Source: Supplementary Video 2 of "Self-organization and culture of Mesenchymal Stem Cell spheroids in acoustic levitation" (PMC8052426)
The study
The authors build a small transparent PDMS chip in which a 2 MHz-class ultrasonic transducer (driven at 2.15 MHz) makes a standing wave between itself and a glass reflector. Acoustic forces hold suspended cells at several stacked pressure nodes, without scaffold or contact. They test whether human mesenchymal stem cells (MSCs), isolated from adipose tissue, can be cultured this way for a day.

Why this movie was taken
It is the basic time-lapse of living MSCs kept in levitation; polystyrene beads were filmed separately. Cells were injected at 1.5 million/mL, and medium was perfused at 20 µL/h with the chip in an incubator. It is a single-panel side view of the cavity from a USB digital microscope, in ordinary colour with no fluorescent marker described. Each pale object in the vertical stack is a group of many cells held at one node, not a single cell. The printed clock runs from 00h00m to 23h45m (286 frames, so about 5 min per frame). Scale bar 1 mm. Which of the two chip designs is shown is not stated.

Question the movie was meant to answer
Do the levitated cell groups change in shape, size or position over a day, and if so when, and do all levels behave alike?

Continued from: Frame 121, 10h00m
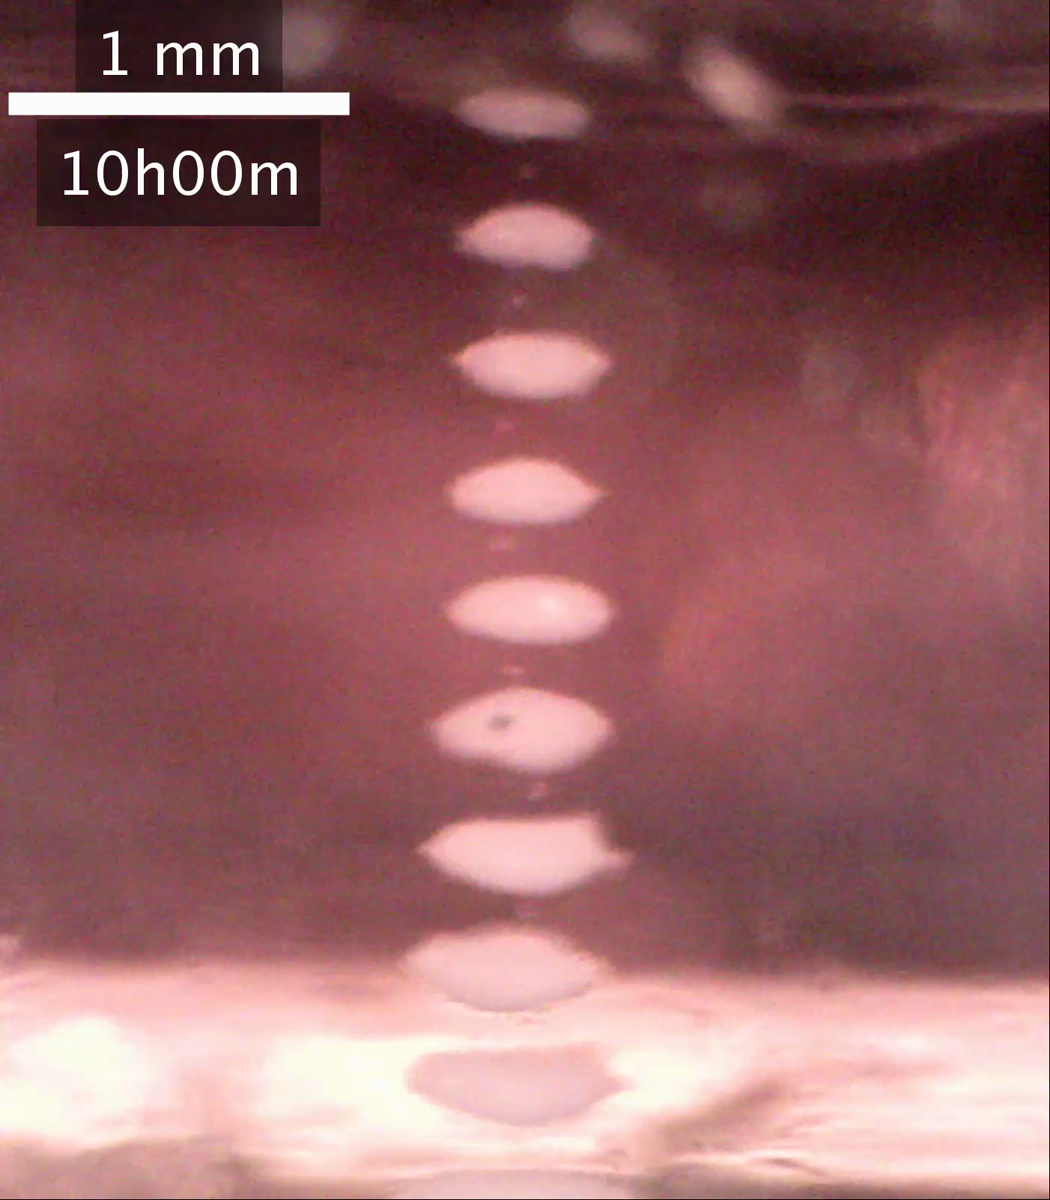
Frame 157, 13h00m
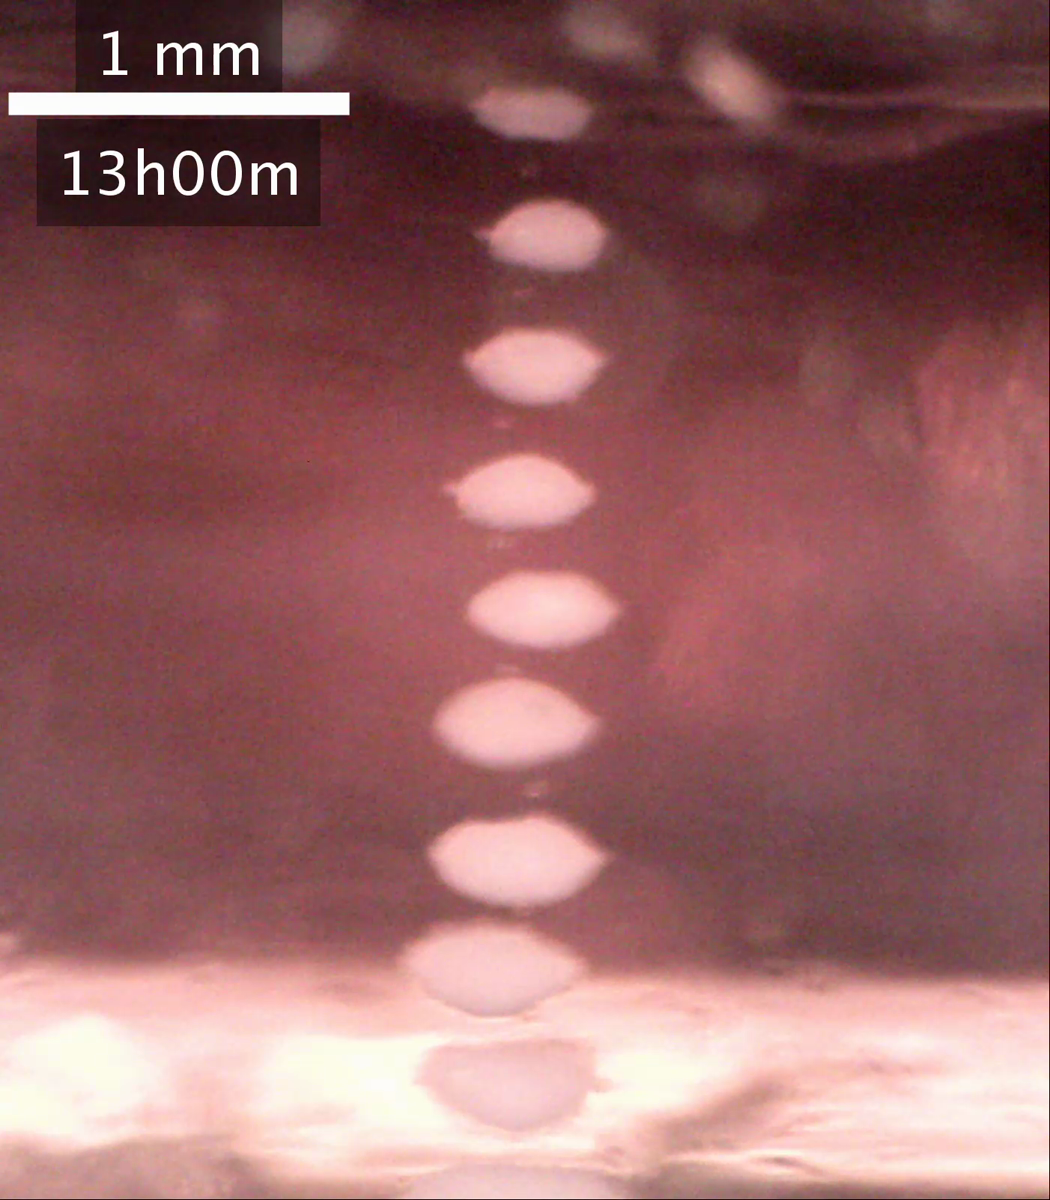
The MSC aggregates are rounding up at every level, mostly by reshaping rather than densifying. Widths fall by roughly 7–14% over three hours while most upper and middle layers thicken by about 8–17%. The second is now about 1.7 times wider than thick and the others close to two. Apparent volume drops only about 5–15%, so cells are probably moving from rim to middle, as cohesive tissue under actomyosin tension would.

The sixth layer's pit persists until 11h45m and is gone at 11h50m, when the whole outline becomes nearly its own mirror image and a faint patch shows on the other side. Closing a pit could not reshape both ends within five minutes, so the aggregate almost certainly turned as one cohesive body. Some earlier changes in tips and notches may therefore also include rotation.

The seventh draws its tip in gradually and its notch shallows. Small tips appear on the second, fourth and ninth, while levels drift sideways independently; the second moves about 0.05 mm. Spacing holds among the upper five, but the sixth rises and the seventh sinks by about 0.02 mm each, so their centres part from 0.37 to 0.40 mm. A drift in depth seen obliquely could explain this without either leaving its node.

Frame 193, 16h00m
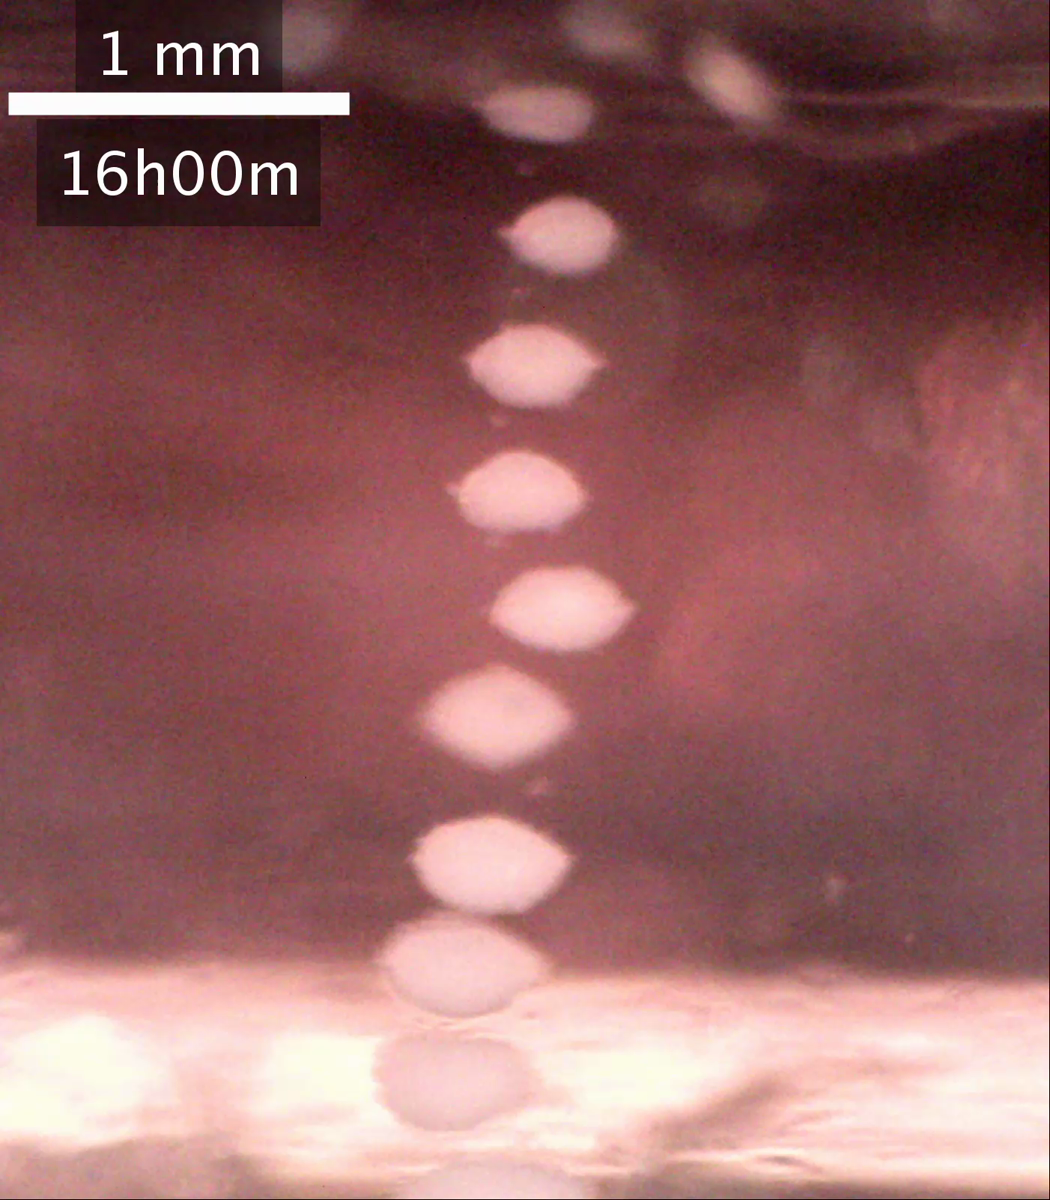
The MSC aggregates keep rounding up, now with much of their apparent volume conserved. Over three hours widths fall by about 4–12% while middles thicken by roughly 6–15%. The upper five layers lose little apparent volume and the lowest three 10–15%, so cells are probably shifting from rim to middle under cohesive tension, with some densification below. The second and sixth are now about 1.5 times wider than thick; none is a sphere.

The seventh layer's notch fills in by about 14h30 and the ninth loses its tip, as expected when tissue tension smooths its surface. The sixth keeps the faint patch it has shown since it turned, so its surface is not yet uniform.

The lower three aggregates drift one way by about 0.08–0.16 mm, the ninth most, while the second and fifth move the other way. Flow or uneven radial trapping may cause this. Centre spacing grows uneven: the sixth is now about 0.32 mm from the fifth and 0.44 mm from the seventh, and it looks softer-focused, so it has probably drifted in depth in an oblique view. Thickening nearly closes the gap between the seventh and eighth, but both remain distinct, with no fusion visible.

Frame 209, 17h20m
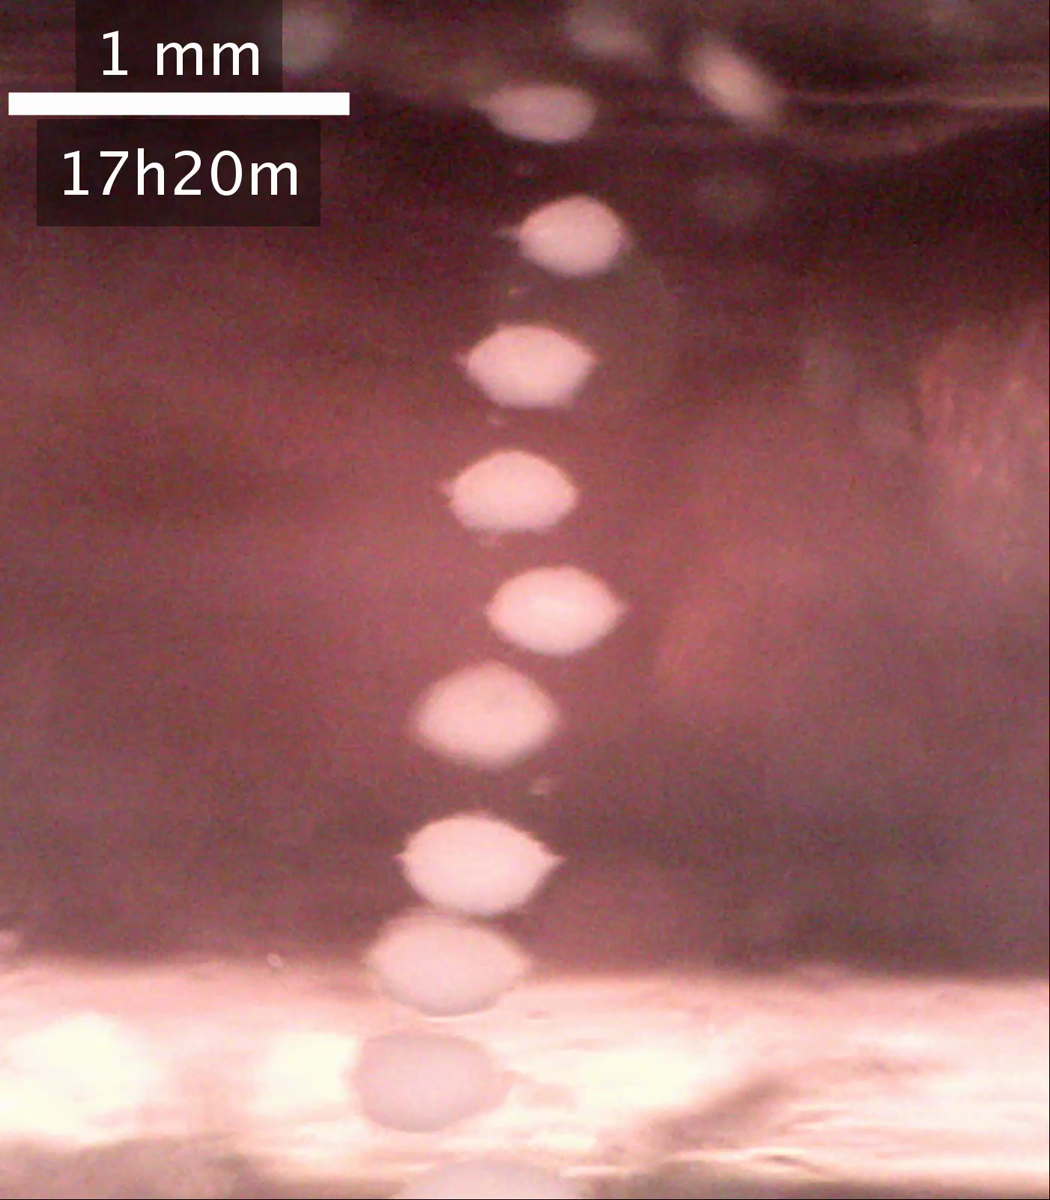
The MSC aggregates are close to a stable shape: contraction has slowed further, with most widths falling by 0–6% and thickness changing little. The fifth narrows most, from about 0.43 to 0.41 mm, and thickens slightly, so cohesive rounding probably continues. None is a sphere; cell tension may be nearing balance with the axial trap's flattening.

Fine rim tips remain on the second to fifth and sharpen on the seventh, perhaps cells or matrix strands held in the nodal plane while the bodies round. On the second, the tip draws out into a short stalk as the body moves away from it.

Position changes more than shape. The lower four keep drifting together by about 0.03–0.08 mm, most at the bottom, while the second moves about 0.02 mm the opposite way, consistent with weak radial trapping plus flow. The fifth, which had been drifting with the second, reverses after about 17h00m and comes back by roughly 0.03 mm, so its lateral hold may be changing. The seventh and eighth now touch in outline, but depth offsets in this oblique view mean that this need not be fusion.

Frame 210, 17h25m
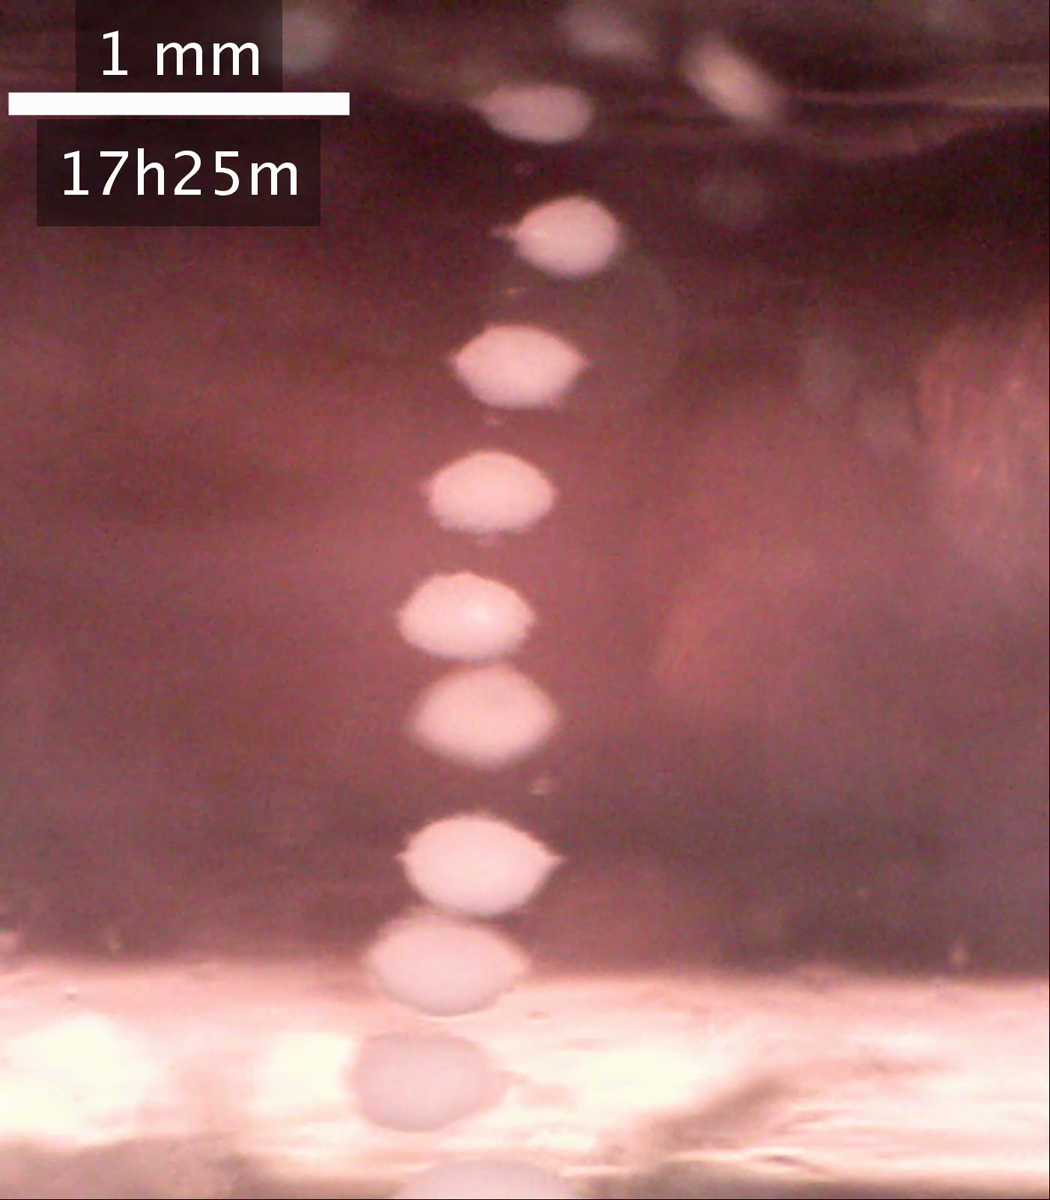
The fifth MSC aggregate jumps sideways as one intact body, about 0.26 mm within five minutes, while cell-driven rounding makes no visible progress. It has no substrate to crawl on, so an outside force must have carried it. Its width stays near 0.39 mm and nothing trails behind, which supports strong cohesion among its cells. Its side tip shrinks and its upper margin looks flatter and bumpier, so it probably also turned.

The levels above follow in the same direction but progressively less: about 0.06 mm for the fourth, 0.03 mm for the third and 0.015 mm for the second. The sixth and those below barely move. This suggests a local disturbance, perhaps the fifth slipping into another weak lateral trap, with the others drawn along by flow or acoustic coupling. The specks between levels hardly shift, arguing against a broad surge.

The fifth also drops about 0.02 mm and nearly touches the sixth in outline; a change in depth could explain this, and no fusion is visible.

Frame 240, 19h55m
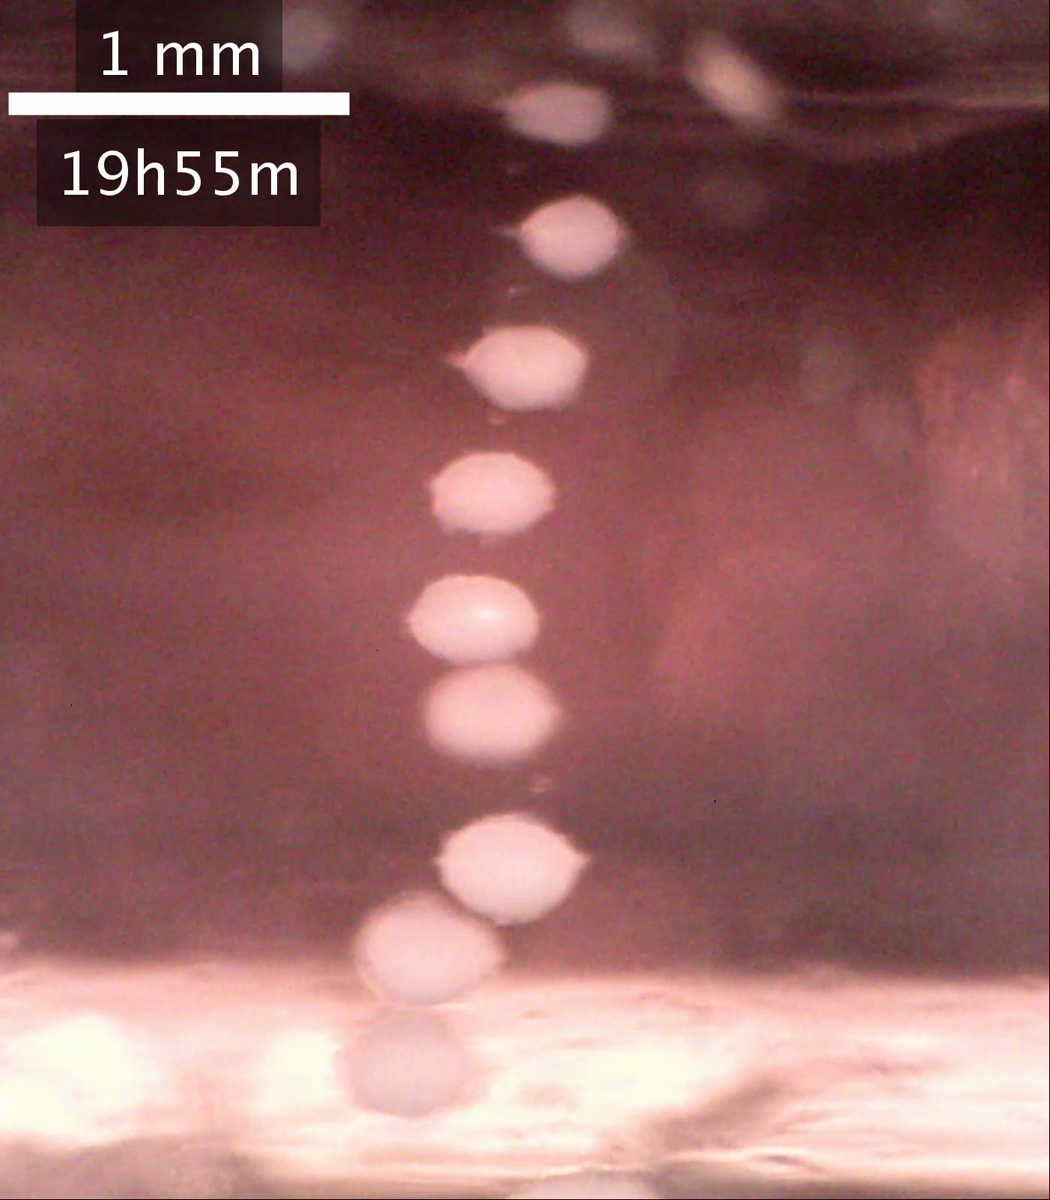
The lowest two fully visible MSC aggregates resume rounding while the upper ones stay close to a stable shape. The eighth narrows from about 0.48 to 0.43 mm and thickens from 0.29 to 0.33 mm, reaching roughly 1.3 times wider than thick, while the ninth mainly narrows. Cohesive actomyosin tension probably draws rim cells inward, though rotation could contribute. The second to fifth change by only a few percent, so the levels still differ in timing.

The largest movement is in the partly seen tenth aggregate below them, which slides about 0.5 mm sideways in steps between about 19h05m and 19h35m, so the lateral hold is weak at the bottom of the stack. The seventh and eighth slide apart: the eighth drifts early, then the seventh moves the other way, mostly after 18h50, in the tenth's direction. Their independent movement argues against fusion despite overlapping outlines. The eighth and ninth also rise together by about 0.05 mm, while the specks between levels stay put. A depth shift seen obliquely is likelier than both leaving their nodes, and fits weak lateral trapping with flow.

The fifth stays near its new position, so its jump lasted. The third's rim tip shrinks on one side and lengthens on the other, possibly through turning or local strand remodelling.

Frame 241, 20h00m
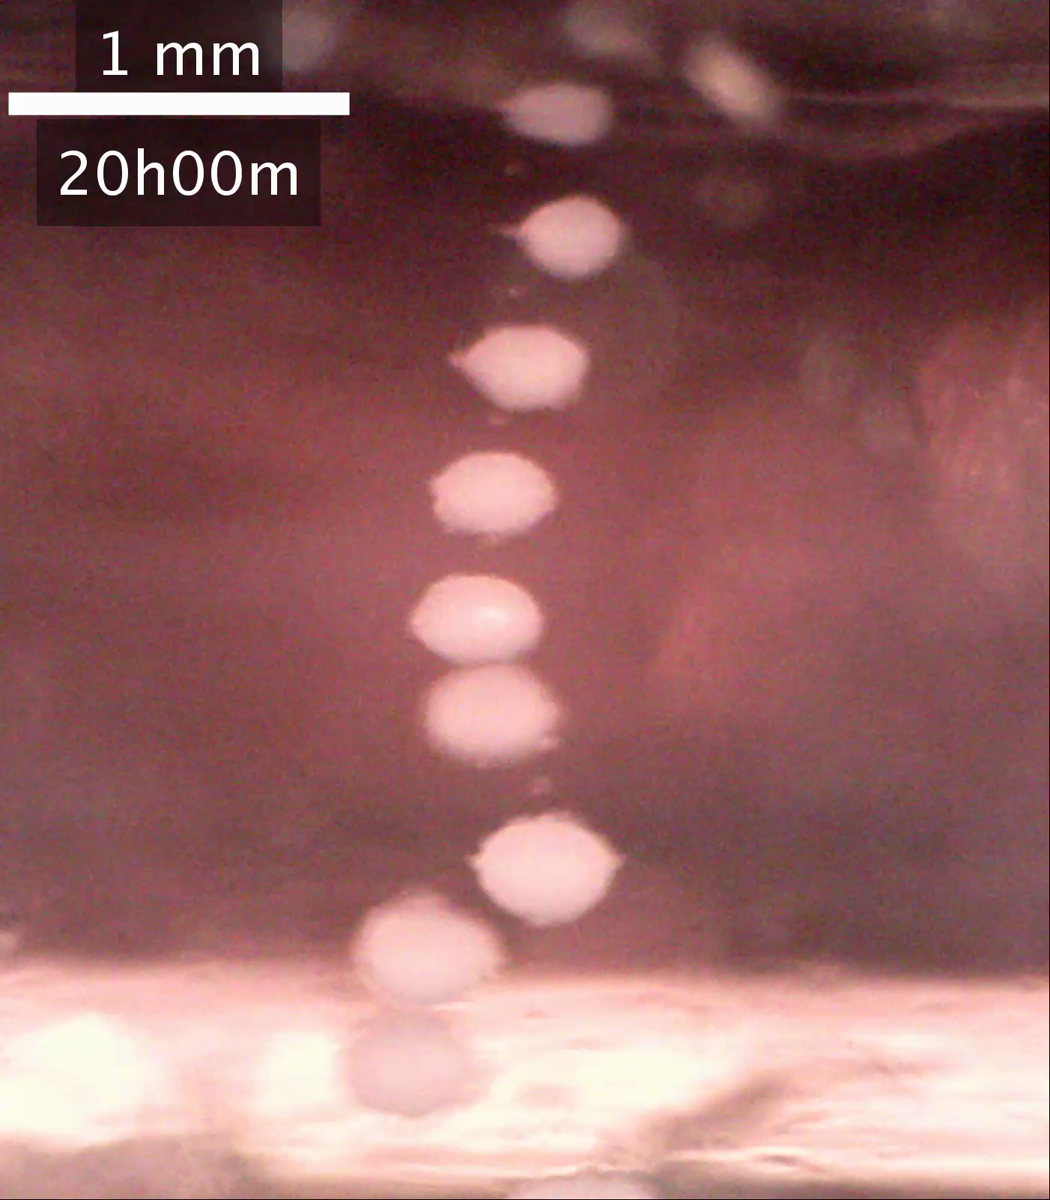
The seventh MSC aggregate slips sideways as one intact body, about 0.10 mm in five minutes, a smaller version of the fifth's jump at 17h25m. It continues the direction it was already drifting, but much faster. Its height barely changes, so its node still holds it axially while the weaker radial trap lets it move. Flow, or a shift between shallow lateral traps, probably carries it; with no substrate, the cells have nothing to crawl on.

The aggregate keeps its width near 0.42 mm. One rim tip shortens while the opposite one becomes clearer, so it probably also turned. The eighth stays put and a clear gap now separates the two, with no strand between them, strengthening the case against fusion.

The sixth hardly moves but shows a new small bump on its lower margin, likely a slight turn rather than new growth. The fifth shifts only about 0.01 mm, and the specks stay in place, so the disturbance is local. Rounding makes no visible progress.

